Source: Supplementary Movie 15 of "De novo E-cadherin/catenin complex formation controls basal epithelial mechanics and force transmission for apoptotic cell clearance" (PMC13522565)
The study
The authors film the outer surface epithelium of living early zebrafish embryos in contact with apoptotic cells, and test the roles of E-cadherin and its catenin partners.

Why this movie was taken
To follow α-catenin in epithelial cells only. Wild-type host embryos were injected with α-catenin-mCherry mRNA. Apoptotic cells (Bax-expressing, with a Lyn membrane marker, probably Cerulean) from a donor embryo were transplanted beneath the epithelium at about 4–4.5 hours post fertilization. Left: α-catenin, intensity colour map (dark purple low, yellow high). Right: membrane marker of transplanted cells, grey. Top: optical section labelled 'Interior'; bottom: side view labelled 'Reslice'. Asterisks mark an apoptotic target; they are white in the first frame and yellow in the last. Confocal stacks about 30 s apart; printed clock (h:min:s) 0 to 10:44. Scale bars probably 10 µm in x and z, from the matching figure.

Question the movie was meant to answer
Where is α-catenin in the epithelial cell during its interaction with an apoptotic target, and does this change over time?

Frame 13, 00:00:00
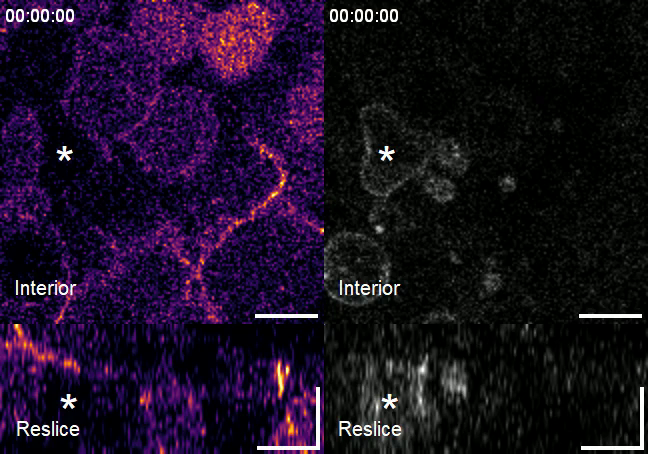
The system is the outer epithelium of the early zebrafish embryo, a sheet of flat cells joined by adherens junctions over looser deep cells. In other work, this epithelium clears dying neighbours: it recognises phosphatidylserine on their surface and engulfs them with actin-driven phagocytic cups. At junctions, E-cadherin binds β-catenin, which binds α-catenin, the link to actin. The experiment asks whether α-catenin also gathers where an epithelial cell meets an apoptotic target. Because only host cells carry α-catenin-mCherry, any signal bordering a target must come from the host.

For now, α-catenin is mainly junctional. It lines the epithelial contacts and the vertices where they meet, and a short vertical junction stands out in the side view. Rounder cells with diffuse signal are probably host deep cells holding cytoplasmic α-catenin, their uneven brightness reflecting uneven mRNA inheritance.

The target is irregular, with small membrane-bound bodies beside it, as expected of an apoptotic cell fragmenting. It occupies an α-catenin-poor space, with no enriched rim in the interior section. In the side view, a sloping α-catenin band ends just above it; this may be the overlying epithelial surface or an obliquely cut junction. Contact is therefore plausible, but engulfment is not yet evident.

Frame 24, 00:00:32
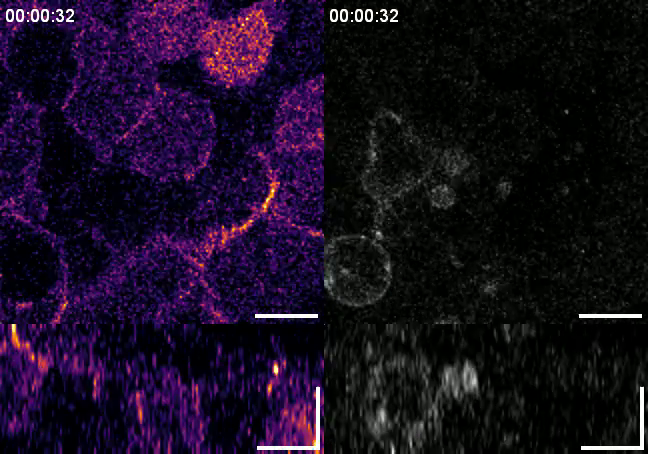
Host cytoplasm or cortex now borders the transplanted material more visibly, but α-catenin is not yet clearly concentrated around the marked target. The clearest contact is at the large round Lyn-positive body next to it: the body fills an α-catenin-poor space, and a thin host arc follows its edge. At 0 s only the lower part of this arc stood out. A host cell is probably fitted closely against this body, though a small shift in focal depth, suggested by the changed look of junctions across the field, could also have brought the arc into view.

The target remains irregular and keeps its small neighbouring bodies. In the side view its membrane now reads as a rounded profile, with patchy α-catenin above and beside it. This fits an epithelial surface draped over the target, but the signal is too broken to call a phagocytic cup. Epithelial junctions remain the strongest linear α-catenin sites, so no transfer of the protein from junction to target is evident in these 32 s.

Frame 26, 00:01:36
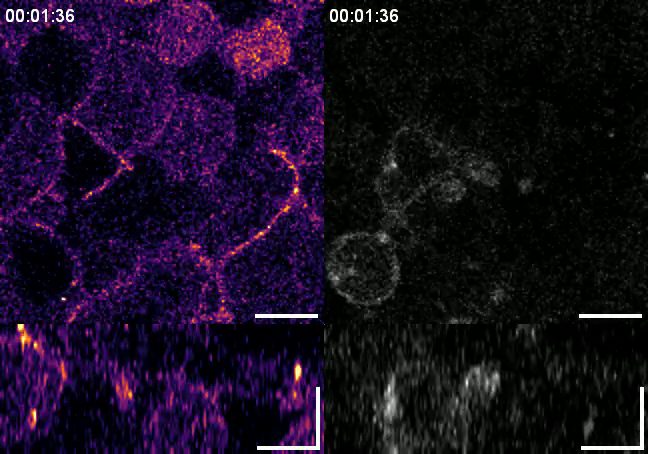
The host has probably begun to build an adhesion-like interface around the target: α-catenin now follows two of its sides. A faint wedge formed by 1:04, and by 1:36 it is longer and sharper, with its point near the small apoptotic bodies and a clear α-catenin-poor space inside that roughly matches the target's Lyn outline. In the side view, α-catenin patches flank the target on both sides, but no continuous layer closes beneath it, so this is contact along its flanks rather than engulfment.

One explanation is that E-cadherin–catenin complexes cluster at the contact and couple it to cortical actin. Alternatively, an existing junction between host cells may have come into the section as the tissue shifted. The bright epithelial junctions persist, so the protein is not obviously leaving them. The host arc by the large round body is still there but has not strengthened and is barely brighter than nearby host cytoplasm, so close contact alone does not explain the wedge.

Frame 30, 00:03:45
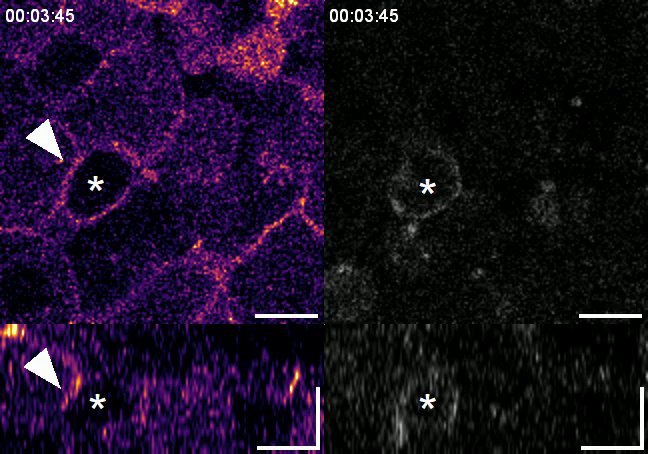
The host now surrounds the target with α-catenin in the interior section, consistent with a phagocytic cup advancing around it. The wedge's open side gained signal first, by 2:08; by 3:13 the rim was nearly continuous, and by 3:45 it is a thin oval ring. The target's Lyn outline changed with it, from angular to rounded. This close match makes a chance host–host junction, my earlier alternative, less likely.

The host cortex probably wraps the target and catenin complexes line the contact, linking it to actin. Cortical tension could be rounding the target, though the dying cell could also be rounding up itself or shifting in depth; the large Lyn-positive body beside it also fades from the section. The ring does not prove closure: in the side view α-catenin is clearest on one upper flank, where the authors place an arrowhead, and no complete envelope is resolved. Junctions remain labelled, so the protein is present at both sites.

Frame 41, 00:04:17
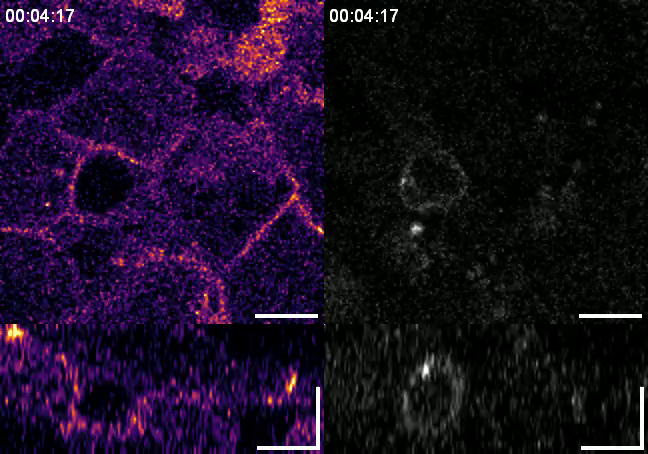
The host now holds the target more deeply, as a phagocytic cup would. In the side view, which at 3:45 showed α-catenin clearly on only one upper flank, patchy signal now runs down that flank, beneath the target and partway up the opposite side. It follows the lower part of the target's Lyn outline, now a rounded profile, while the upper side remains incompletely bordered. This supports a cup more strongly than before, but not a sealed phagosome.

α-catenin is not uniform along the contact. In the interior section it stays sharp on two adjoining sides, while the crisp edge on the opposite lower side has become faint and diffuse. Catenin complexes there may be turning over or moving along the cup. However, host signal has also filled the formerly dark area next to that edge, so a changed depth could explain the loss. The small Lyn-positive body nearby has no distinct α-catenin rim, and epithelial junctions remain labelled.

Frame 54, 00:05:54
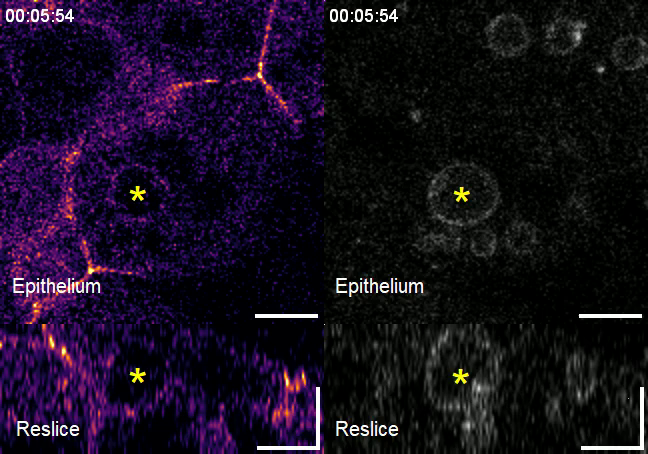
By 5:54 the target probably lies inside an epithelial cell, and the α-catenin around it has dimmed without disappearing. The displayed section now passes through the epithelium, where sharp junctions meet at vertices, and the target's Lyn-marked membrane is a smooth circle set in from the nearest host border. A thin, broken rim still surrounds it, about half as bright as the cup and far weaker than the junctions. Host cytoplasm here is dimmer too, so planar brightness alone cannot prove loss, but the bright flank is also missing from the side view.

Until 5:22 the cup stayed strongly labelled and its lower edge was distinct again, so the fading I noted at 4:17 was not lasting. In the side view the cup sagged about 6 µm below the epithelium's lower border; by 5:54 its α-catenin floor lies 3–4 µm higher, nearly level with that border, with other Lyn-positive material left below. The epithelium has probably drawn the target in. Catenin may leave as cup actin disassembles, as happens when macrophages ingest large particles (PMC4634337). Closure itself was not seen, and the smaller Lyn-positive bodies nearby lack clear rims.

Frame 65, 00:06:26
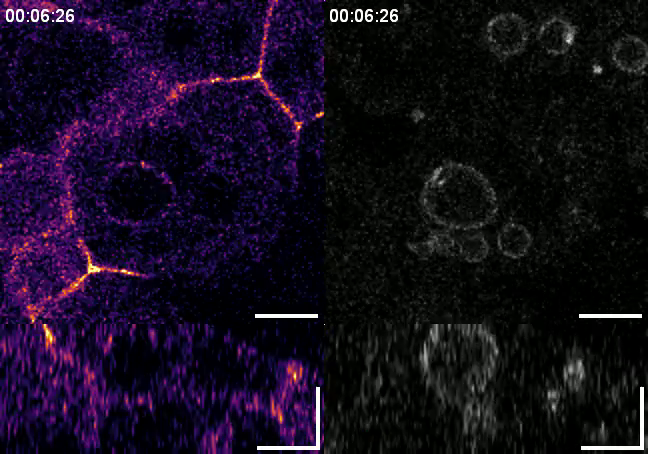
The target now sits inside the outline of one epithelial cell, as an internalised body would. Sharper junctions and vertices trace more of that cell's border, and the target's Lyn-marked membrane lies clear of it. Beside the target, the same cell holds a round α-catenin-free space with no Lyn outline, probably its nucleus. In the side view the target has moved slightly further toward the embryo surface, by roughly 1 µm, and α-catenin still runs beneath it as a flat band, consistent with host material separating it from the deep cells. Its top is cut off by the edge of the view, so closure on that side cannot be checked.

The host keeps a thin, low α-catenin rim around the target, about as bright and as complete as at 5:54, with one brighter spot. The junctions sharpened over the same 32 s without the rim brightening, so better focus did not uncover a strong rim. Some catenin probably remains on the young phagosome, although cytoplasm pressed around it could add to the signal. The small Lyn-positive bodies still lack distinct rims.

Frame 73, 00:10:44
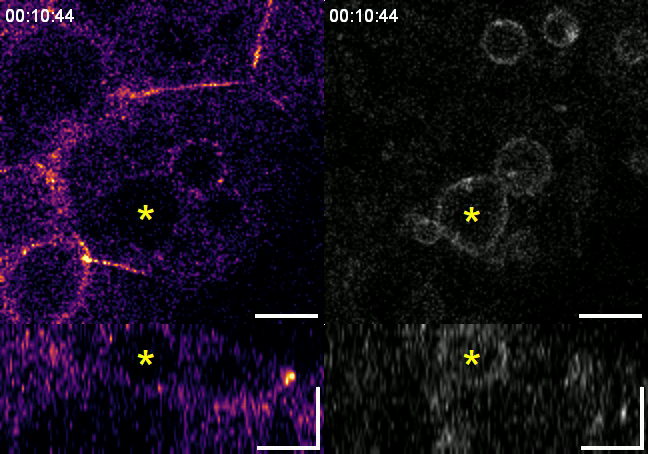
The epithelial cell has now cleared α-catenin from the target it holds, while a second apoptotic body in the same cell outline carries a rim. The target's rim held steady at its low level to about 8:03, and at 8:35 it gathered into bright patches on opposite sides, one facing the probable nucleus. It thinned at 9:07, and by 9:40 only isolated spots stood above the cytoplasm; from 10:12 the target occupies an unbordered α-catenin-poor space. It also rose another 2 µm or so toward the embryo surface, while Lyn-positive material stayed below the host's lower border.

The second Lyn-positive body appeared faintly at 8:35, filled in at 9:07 and became a ring by 9:40, as a sphere does when it crosses the section. Its patchy α-catenin rim was visible by 9:40 and has not weakened by 10:44. With junctions still bright and both Lyn outlines clear, focus or bleaching is an unlikely explanation for the target's loss. Catenin complexes probably disperse as each phagosome matures and uncouples from cortical actin, the second being at an earlier stage, though its uptake was not seen. The target's Lyn outline persists and has become more angular, so it is not yet visibly degraded.

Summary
The surface epithelium of the zebrafish embryo probably takes up an apoptotic cell here, using α-catenin, which links cadherin complexes to actin, at the contact. At 0:00 host α-catenin marks the epithelial junctions, and the irregular target has no distinct rim. By 1:36 α-catenin borders two of its sides, and by 3:45 it forms an oval ring as the target's Lyn outline rounds up. From 4:17 to 5:22 the side view shows α-catenin along the flanks and beneath the target, sagging about 6 µm below the epithelium's lower border, as expected of a phagocytic cup.

By 5:54 the target lies within an epithelial cell's outline, now viewed in an epithelial section, and its rim is about half as bright. That low rim holds until about 8:03, gathers into patches at 8:35, and is down to isolated spots by 9:40 and gone by 10:12. Junctions keep their α-catenin throughout. The complexes probably grip the target during uptake, then disperse from the phagosome. Closure was not seen, and the Lyn outline persists at 10:44, so degradation is not evident.

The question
Α-catenin is at the epithelial junctions throughout and appears at the host's contact with the target only for a time. It borders the target by 1:36, encircles it in section by 3:45 and lies beneath it at 4:17–5:22. The loss has two steps: a drop between 5:22 and 5:54, then a plateau lasting to about 8:35 and a final loss by 9:40–10:12.

The first step coincides with the change to an epithelial section, where host cytoplasm is also dimmer, so its true size is uncertain, although the side view loses its bright flank too. The second step occurs in an unchanged type of view with bright junctions and is secure. The side view cuts off the target's top, so loss cannot be timed from closure. In the paper's companion β-catenin movie a weak ring likewise remains after the target appears in the epithelium and fades over about 4.5 min. This movie shows one main target, does not test whether α-catenin is required, and cannot tell whether the protein comes from junctions or cytoplasm.

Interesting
First, at 10:12–10:44 a second Lyn-positive body within the same cell outline keeps a patchy rim while the target has none. Each phagosome may lose catenin on its own schedule. I am fairly sure of the difference, less of its cause, since this body's uptake was not seen. Imaging α-catenin with PI3P or Rab markers and timing both from closure would test this.

Second, small Lyn-positive bodies near the target lack distinct rims. Small fragments may need little adhesion, or their rims may be too faint to resolve; some may also have lost theirs already. Confidence in the cause is low; targets of graded size, with E-cadherin and actin imaged, would help.

Third, Lyn-positive material stays beneath the host's lower border after the target has risen into the epithelium. The epithelium may have taken only part of the apoptotic cluster, or separate debris may simply lie there. Fuller stacks following each body from the start would decide.

